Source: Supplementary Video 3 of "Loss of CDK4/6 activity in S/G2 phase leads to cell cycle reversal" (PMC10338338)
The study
The authors follow single human cells live to test how cells already past the restriction point respond when mitogen signalling, or the kinases CDK4/6 that act downstream of it, is blocked.

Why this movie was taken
It is one of several single-cell examples. An MCF-10A cell (non-transformed human breast epithelium) was imaged first without drug, then given a CDK4/6 inhibitor during S/G2 (time 0, dashed line). Three panels show the same field, kept centred on the cell marked by the white arrow. Left, green: CDK2 sensor, mainly nuclear when CDK2 activity is low and more cytoplasmic when it is high. Middle, red: APC/C degron reporter, which is destroyed when APC/C is active, so dark means APC/C on. Right, blue: nuclei (H2B-mTurquoise). The graph below plots the arrowed cell's CDK2 activity (green) and APC/C activity (red, opposite in sense to the red image). The time axis runs from -12 h to about 28.6 h; 204 frames, so about 12 min apart. Each image box is 40 µm wide.

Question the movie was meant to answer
What does this cell do after the CDK4/6 inhibitor is added, and how do its CDK2 and APC/C activities behave?

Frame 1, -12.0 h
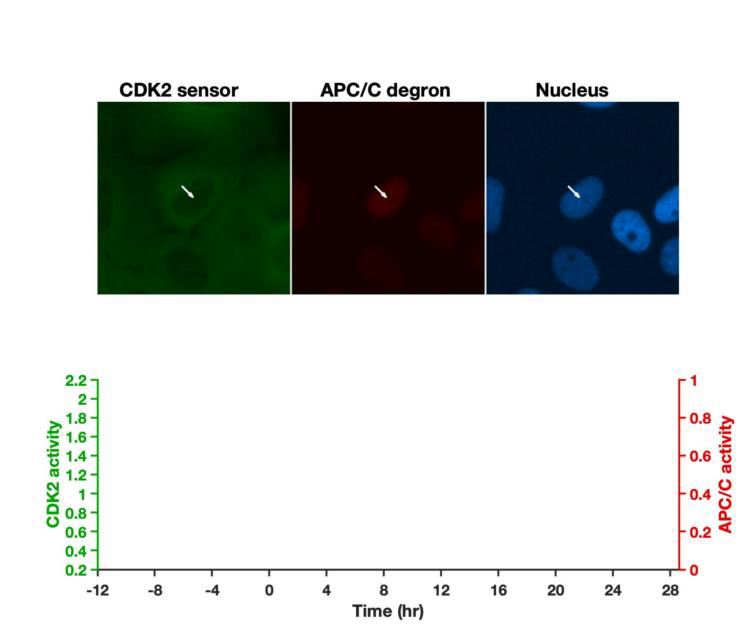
These are cycling human breast epithelial cells, and the circuit on view is the one that commits them to division. Mitogen signalling induces cyclin D, which activates CDK4/6. CDK4/6 begins to phosphorylate Rb, freeing E2F to make cyclins E and A, and the CDK2 they activate keeps Rb phosphorylated. In the textbook view, this loop makes commitment independent of mitogens and CDK4/6 past the restriction point. APC/C inactivation near S-phase entry then lets its substrates, including cyclin A, accumulate until mitosis. By inhibiting CDK4/6 in S/G2, the experiment asks whether CDK2 really sustains itself and carries the cell to mitosis, or whether the cell can still turn back.

No drug is present yet. The arrowed cell already appears to have active CDK2, because its nucleus is darker than its cytoplasm in the sensor panel, meaning that phosphorylated sensor has been exported. Its APC/C is probably off, since its nucleus retains more degron reporter than its neighbours do. Together these suggest S or G2, and the smooth, oval, uncondensed nucleus confirms interphase. With 12 h left before the drug, this cell may well divide first, so that a daughter is the one treated. The activity traces have not begun, so this staging rests on the images alone. The dimmer neighbours show that the population is unsynchronised.

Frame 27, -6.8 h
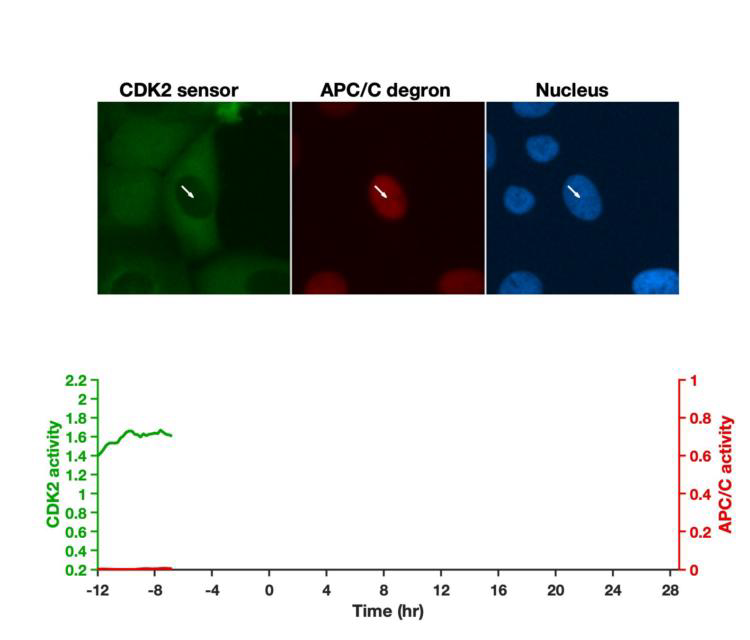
The arrowed cell is moving through S/G2 with its commitment circuit switched on, and the traces now confirm the earlier staging. CDK2 activity climbs from about 1.4 to 1.65 over the first two to three hours, then levels off near 1.6. Cyclin A accumulation probably drives the rise, and Wee1-type inhibitory phosphorylation or p21 may limit it, though neither is measured here.

APC/C activity stays at essentially zero while the degron reporter keeps brightening in the nucleus, roughly doubling over these five hours. APC/C is therefore not being shut off further: reporter made since its inactivation simply accumulates because nothing destroys it. The nucleus stays smooth and uncondensed, so the cell has not entered mitosis.

A neighbour divides beside it at the end of this stretch. That cell is rounded and condensed at -7.2 h, with reporter still present; by -7.0 h its chromosomes have separated into two sets and the reporter is gone; by -6.8 h two small nuclei are re-forming, with no degron reporter and no nuclear exclusion of the CDK2 sensor. These newborn sisters show the state opposite to the arrowed cell's, APC/C on and CDK2 low, which mitotic exit produces within minutes.

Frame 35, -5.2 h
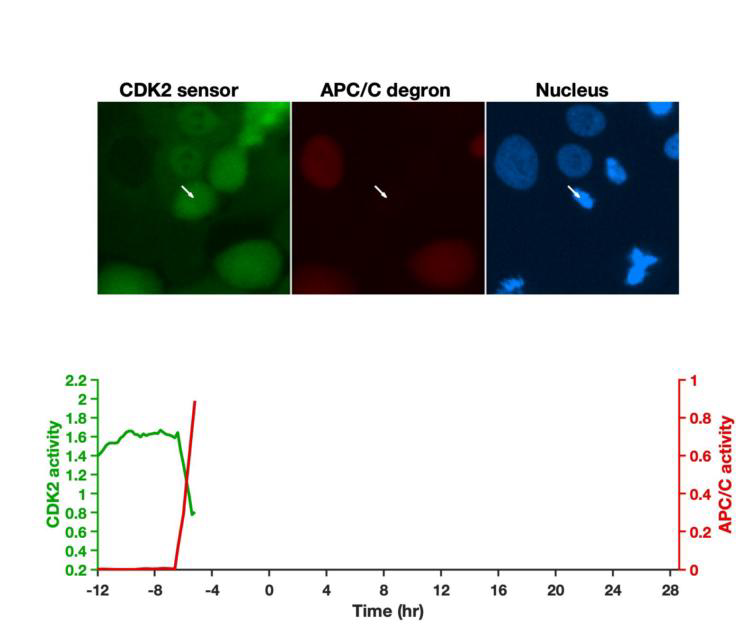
The arrowed cell has completed the cycle it was committed to, dividing before any drug, so a daughter will be the one treated. The nucleus is intact until -6.0 h. By -5.8 h its chromosomes have condensed and its envelope has broken down, because both reporters have spread through the cell. The chromosomes are compacted, probably at metaphase, by -5.4 h, and by -5.2 h two chromatin masses lie in two rounded daughters.

The degron reporter persists until -5.4 h, then vanishes as the sisters separate. This fits APC/C being released once chromosomes are attached, destroying securin and cyclin B to permit anaphase and mitotic exit. A neighbour with condensed, unseparated chromosomes still holds its reporter.

The APC/C trace rises to 0.9 and CDK2 falls to 0.8, but both start while the nucleus is intact, reporter-bright and still excluding the sensor, so the early slopes are probably smoothing. Envelope breakdown also mixes the sensor, making CDK2 readings unreliable until the daughter nucleus re-forms.

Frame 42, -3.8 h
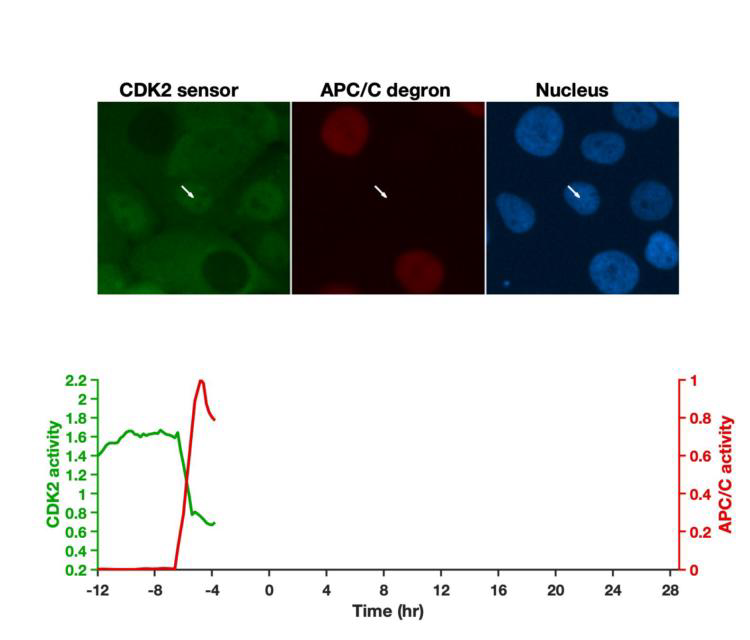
The daughter has left mitosis and is resetting into early G1, with its commitment circuit turned down. Its chromatin is already decondensing into a small nucleus at -5.0 h and is rounder and more spread by -3.8 h. The sensor is back in the nuclei of both sisters, so CDK2 readings are meaningful again. CDK2 activity drifts from 0.8 to a minimum near 0.67, as expected if phosphatases erase mitotic phosphorylation while cyclin A is gone.

The APC/C trace peaks at 1 near -4.8 h, then eases to 0.8, yet no degron reporter returns. APC/C therefore still destroys its substrates, probably now through Cdh1, and the dip need not mean inactivation. A neighbour repeats the sequence, keeping its reporter at metaphase and losing it as its chromosomes separate.

CDK2's last uptick is too small to count as re-entry. To be in S/G2 when the drug arrives, this daughter must raise CDK2 and switch off APC/C within about four hours, a short G1.

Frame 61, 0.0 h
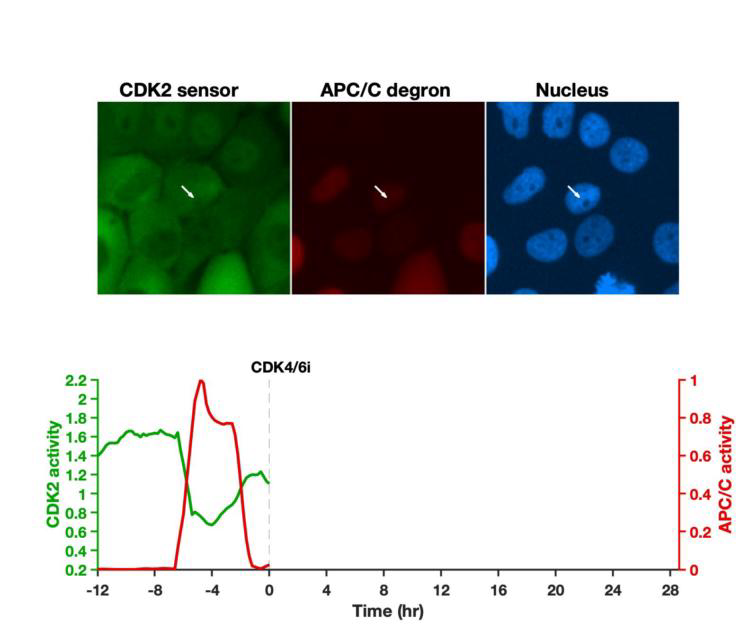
The daughter re-enters the cycle after an unusually short G1, so the drug reaches a cell that is probably in early S phase. CDK2 climbs from 0.67 to about 1.2 by -1.2 h, so the small uptick I discounted was the start of re-entry. Mitogen signalling, perhaps carried over from the mother, probably drives this through CDK4/6, Rb and E2F.

APC/C stays near 0.77 until about -2.6 h, then falls to nearly zero by -1.2 h. This abrupt drop, during CDK2's more gradual rise, fits a switch: in other work, CDK2 phosphorylates Cdh1 and the E2F target Emi1 then turns from APC/C-Cdh1 substrate into inhibitor (PMC8343065). Nuclear degron signal starts to rise after -1.0 h and is faintly visible by 0 h, as cyclin A presumably accumulates too.

CDK2 slips from 1.2 to 1.1 as the inhibitor arrives. A vehicle-treated cell from the same study dips from 1.5 to 1.2 at its own addition, so handling, not loss of CDK4/6, is the likeliest cause.

A neighbour divides before the drug: its envelope breaks down by -1.0 h, it reaches anaphase at -0.6 h, and its daughters are reporter-dark by -0.4 h. The test is whether CDK2 now holds in the arrowed cell without CDK4/6.

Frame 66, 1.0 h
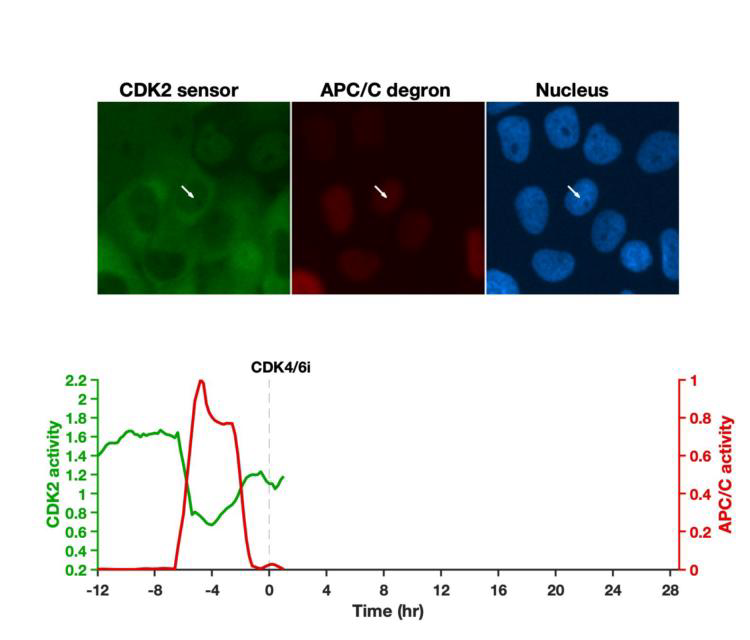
The treated daughter stays committed through its first hour without CDK4/6 activity. CDK2 dips to about 1.05 near 0.4 h and then recovers to about 1.17, and APC/C shows a tiny rise that falls back to zero. A vehicle-treated cell from the same study shows the same dip and the same small bump, so both probably reflect the medium addition and neither reports loss of CDK4/6. The sensor agrees, leaving the nucleus slightly darker than the surrounding cytoplasm, and degron reporter is brightening in the nucleus, so APC/C's substrates still accumulate.

CDK2 bound to cyclins E and A is probably keeping Rb phosphorylated in place of CDK4/6. One hour cannot show whether this sustains itself: existing E2F transcripts and cyclins could carry CDK2 for a while, so a slow decline remains possible.

A neighbour already in mitosis when the drug arrived finishes anyway. Its chromosomes lose their surrounding reporter by 0.6 h, then decondense into a small round nucleus by 1.0 h, consistent with mitotic exit not needing CDK4/6.

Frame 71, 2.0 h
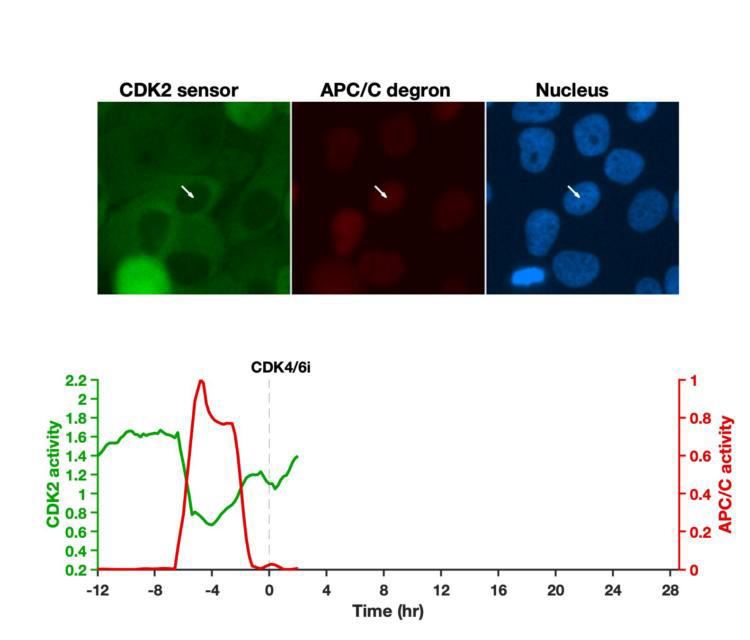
The treated daughter is now increasing its CDK2 activity with CDK4/6 blocked, as expected of a committed S-phase cell. Activity rises steadily from about 1.17 to 1.4, passing its pre-drug peak of 1.2 and approaching the mother's plateau near 1.6, while the nucleus becomes more clearly depleted of sensor. This argues against the immediate decline I left open. APC/C stays at zero and the nucleus keeps its degron reporter, so cyclin A is probably accumulating, activating more CDK2 and helping keep Rb phosphorylated. Still, E2F transcripts made before the drug could fuel this rise, so it does not yet prove that the loop sustains itself.

A neighbour enters mitosis after drug addition. Its reporter spreads out of the nucleus as its chromosomes condense by about 1.4 h, and they form a compact metaphase-like plate by 2.0 h. That cell was probably in late G2, too near mitosis to reveal a slow requirement for CDK4/6. The arrowed cell has hours to go, making it the stronger test.

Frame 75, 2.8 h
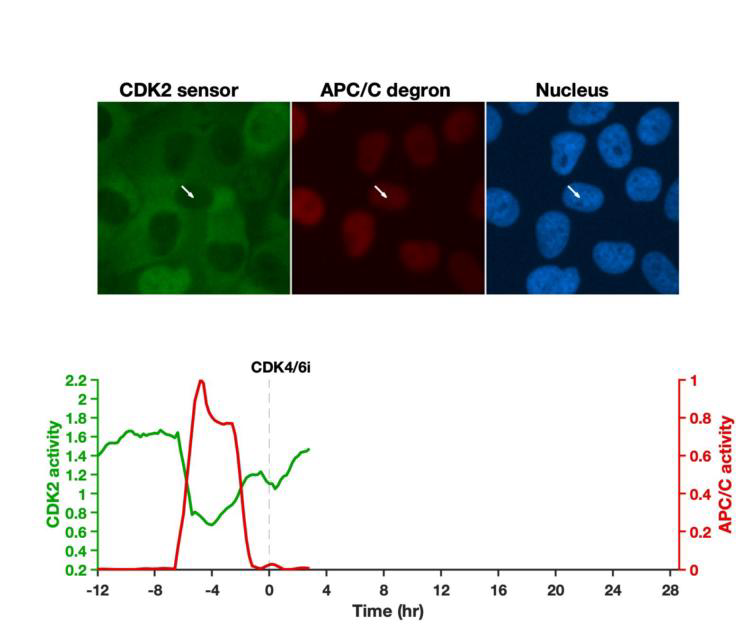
The treated daughter is still progressing through S phase without CDK4/6 activity, but its CDK2 rise is slowing, from about 1.4 to 1.46. It may be nearing a plateau like its mother's, or E2F-driven cyclin supply may be starting to limit it; the trace cannot yet separate these. APC/C stays essentially off, the nucleus keeps its degron reporter and excludes the CDK2 sensor, and its smooth outline shows no approach to mitosis.

The metaphase neighbour exits mitosis abnormally. Its plate bends into a horseshoe by 2.2 h, then swells and decondenses into one large, lobed chromatin mass by 2.6 h instead of two separated sets. Its reporter is lost and the sensor returns to this nucleus, so APC/C probably switched on and CDK activity fell although segregation or cytokinesis failed. It may now be tetraploid, though closely apposed sister nuclei remain possible. One such cell cannot implicate the drug, particularly since another neighbour finished mitosis normally after treatment.

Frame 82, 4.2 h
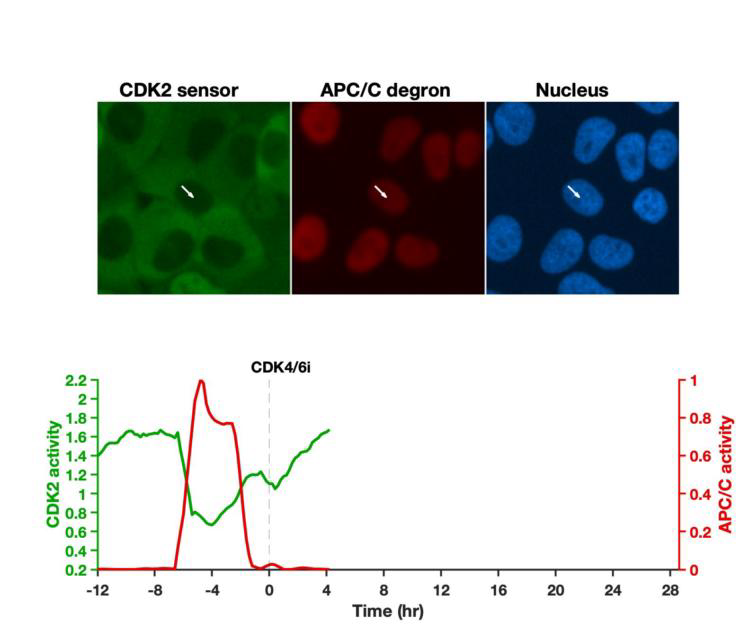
The treated daughter is strengthening its S-phase program without CDK4/6 activity: CDK2 activity climbs from about 1.46 to 1.66, reaching its mother's pre-mitotic plateau. The slowing I noted at 2.8 h was therefore brief, and cyclin supply was not yet failing. APC/C stays at zero and the degron reporter brightens slightly in the nucleus, so cyclin A is probably accumulating too. CDK2 is probably keeping Rb phosphorylated and E2F active. However, with APC/C off, cyclin A should be degraded slowly, so transcripts and protein made before the drug could still contribute. The smooth, uncondensed nucleus shows that the cell has not entered mitosis; the real test is whether high CDK2 lasts until it does.

The neighbour with the lobed chromatin mass remains reporter-dark with sensor in its nucleus, a G1-like state. Another neighbour's nucleus becomes smaller and rounder, but it too lacks degron reporter, so it is probably changing shape rather than entering mitosis.

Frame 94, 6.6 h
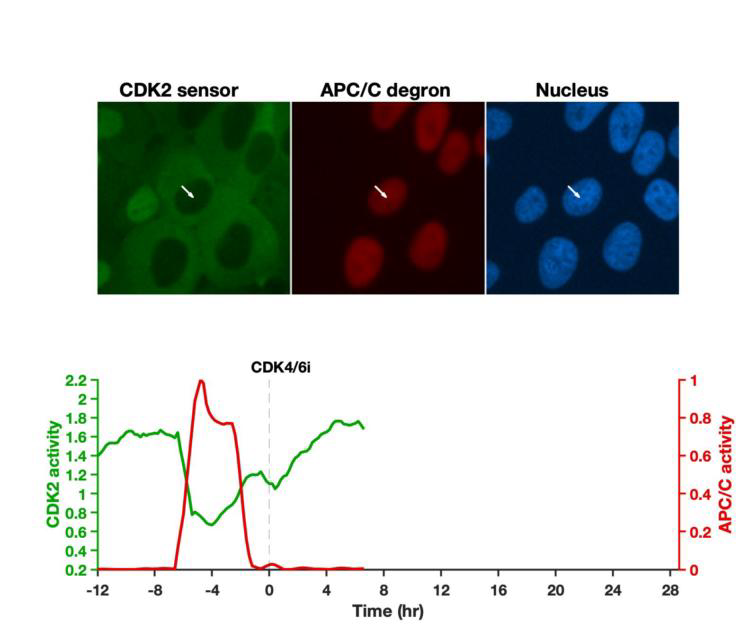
The treated daughter has reached a high CDK2 plateau and holds it without CDK4/6 activity, as its mother did before mitosis. CDK2 activity rises from about 1.66 to 1.77 by 4.8 h, slightly above the mother's level, then stays near 1.7 to 1.75. The final dip to 1.69 is no larger than the mother's fluctuations, so it is not yet a decline. APC/C stays at zero and the nucleus gains degron reporter, so cyclin A is probably still protected. The levelling may reflect Wee1-type restraint in late S/G2, or cyclin synthesis falling to match its loss; the uncondensed nucleus shows mitosis has not begun.

Two neighbours divide about five hours into treatment. Their chromosomes condense by 5.0 h; one is in anaphase by 5.4 h while the other still forms a plate. By 6.6 h, a daughter beside the arrowed cell has nuclear sensor and no reporter. These cells were probably in S/G2 at drug addition, so they completed more of the cycle without CDK4/6 than the earlier mitotic cells. Their divisions also weaken the case that the drug caused the earlier abnormal exit.

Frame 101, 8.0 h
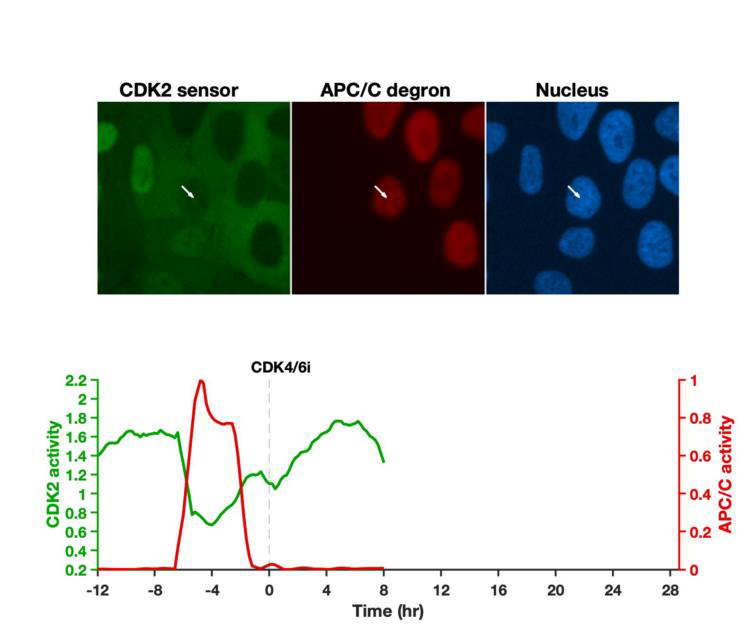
The treated daughter is now losing CDK2 activity without entering mitosis, the first sign that its commitment may not sustain itself without CDK4/6. Activity drops with increasing speed from about 1.75 near 6.2 h to 1.33, so the dip I dismissed at 6.6 h was the start of a real decline. The nuclear exclusion of sensor weakens too, although spreading neighbours could blur the cytoplasmic reading. This is unlike the mother's mitotic fall: the chromatin stays uncondensed, the nucleus keeps its degron reporter, and APC/C remains at zero.

Declining Rb phosphorylation and E2F output are probably letting cyclin A run down even with APC/C off. Inhibition of CDK2 by p21 is an alternative; neither is measured.

A neighbour, intact at 6.8 h, aligns its chromosomes by 7.2 h and has reporter-dark daughters by 7.6 h. It was probably further along at drug addition, reaching mitosis before its CDK2 could decay.

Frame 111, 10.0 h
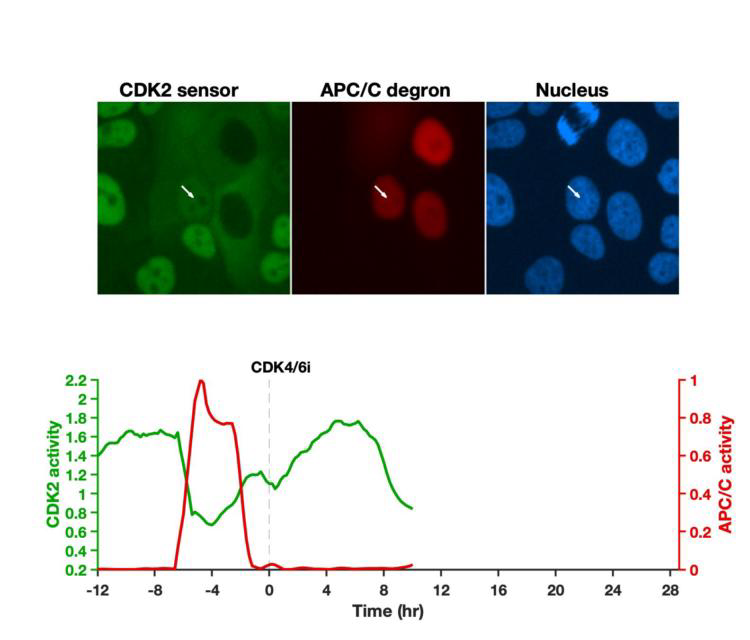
The treated daughter is losing its commitment without dividing: CDK2 activity falls from 1.33 to about 0.84, close to its post-mitotic level of 0.8. The fall is steep until about 9 h, then slows. The sensor evens out between nucleus and cytoplasm near 8.8 h and by 10.0 h is slightly stronger in the nucleus, while the chromatin stays uncondensed, so mitosis cannot explain this loss. Declining E2F output and cyclin A remain the likely cause, with p21 as the alternative.

CDK2 collapses while APC/C is essentially off, so APC/C did not start the collapse. The degron reporter is in fact at its highest in this cell's life, rising slightly until about 9.8 h, so its destruction has not resumed. The APC/C trace lifts to about 0.02, no larger than the bump near drug addition, but falling CDK2 could soon let Cdh1 activate APC/C.

Neighbours still divide: one aligns its chromosomes by 8.6 h and has separate daughters by 9.0 h, while another condenses at 9.4 h and reaches anaphase at 10.0 h. The outcome probably depends on whether mitosis comes before CDK2 decays.

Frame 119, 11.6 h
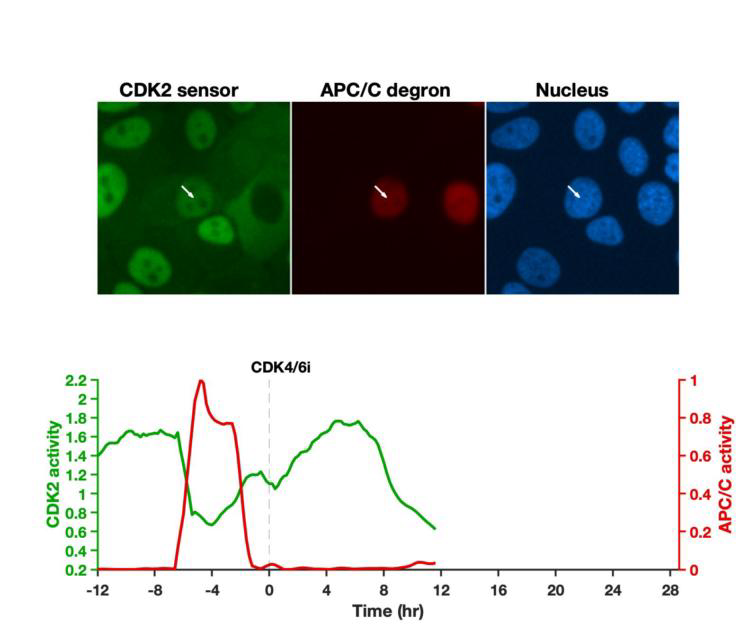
The treated daughter has now left the CDK2-high state altogether without entering mitosis. CDK2 activity falls steadily from about 0.84 to 0.63, just below its early-G1 minimum of 0.67, and the sensor has moved back so that the nucleus is clearly brighter than the surrounding cytoplasm. The chromatin remains uncondensed.

APC/C barely follows. Its trace reaches only about 0.04 by 10.6 h and then flattens, but the nuclear degron reporter falls steadily by about a fifth from 10.0 h. A neighbour that still excludes the sensor keeps its reporter bright over the same time, so this is a change in the arrowed cell: either weak destruction has begun or synthesis is dropping as E2F output fails. Low CDK2 with APC/C still nearly off is a combination that G1 lacked. Leftover Emi1 is probably still blocking APC/C-Cdh1, as in other G2 cells that keep Cdh1 silent after CDK inhibition (PMC5007458), and should wane if E2F output has fallen.

A reporter-bright neighbour, intact at 10.2 h, condenses by 10.6 h, enters anaphase at 11.0 h and has lost its reporter by 11.2 h. CDK2 loss is therefore not synchronous across cells.

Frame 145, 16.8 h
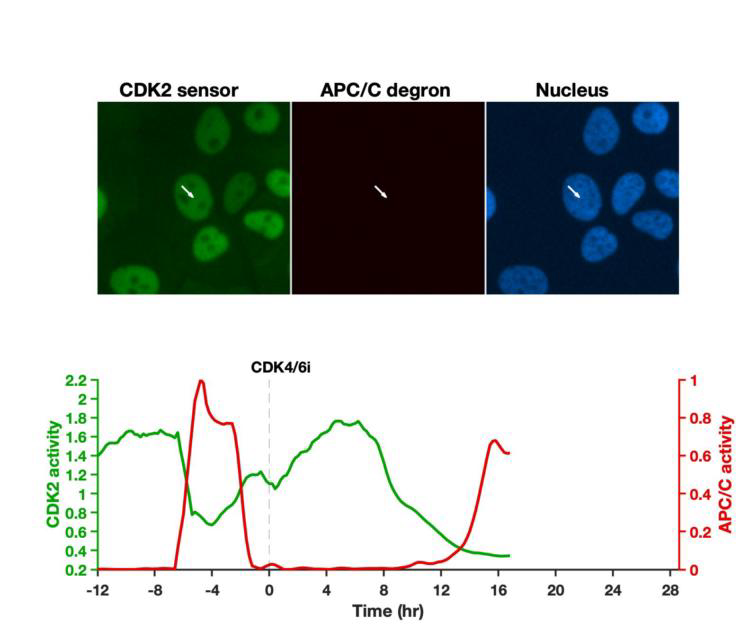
The treated daughter has now left the cycle without dividing, switching APC/C back on inside an intact interphase nucleus. APC/C activity creeps up from about 0.03 after 12 h, accelerates past 0.25 at 14.2 h and peaks near 0.68 just before 16 h, as the degron reporter fades and is gone by 15.0 h. The chromatin never condenses and the nucleus stays single, so this is probably APC/C-Cdh1 released by Emi1 loss and low CDK2, not mitotic APC/C-Cdc20. Once active, it should destroy remaining cyclin A, making return harder.

CDK2 falls from 0.63 to about 0.34 and flattens, well below the early-G1 minimum, with the sensor strongly nuclear. The nucleus meanwhile enlarges by nearly a fifth, becoming larger than the mother's just before she divided. Its H2B total is nearly twice its G1 value, whereas a reporter-dark newborn neighbour gained about a third over nine hours. This suggests a G0-like state with a largely replicated genome, though H2B is not a DNA measurement.

The neighbour that still excluded the sensor enters mitosis by 12.0 h, its reporter spreading as its chromatin condenses, and has divided by 12.6 to 12.8 h: its reporter is gone and a daughter nucleus is decondensing. The two fates fit a race between mitosis and CDK2 loss.

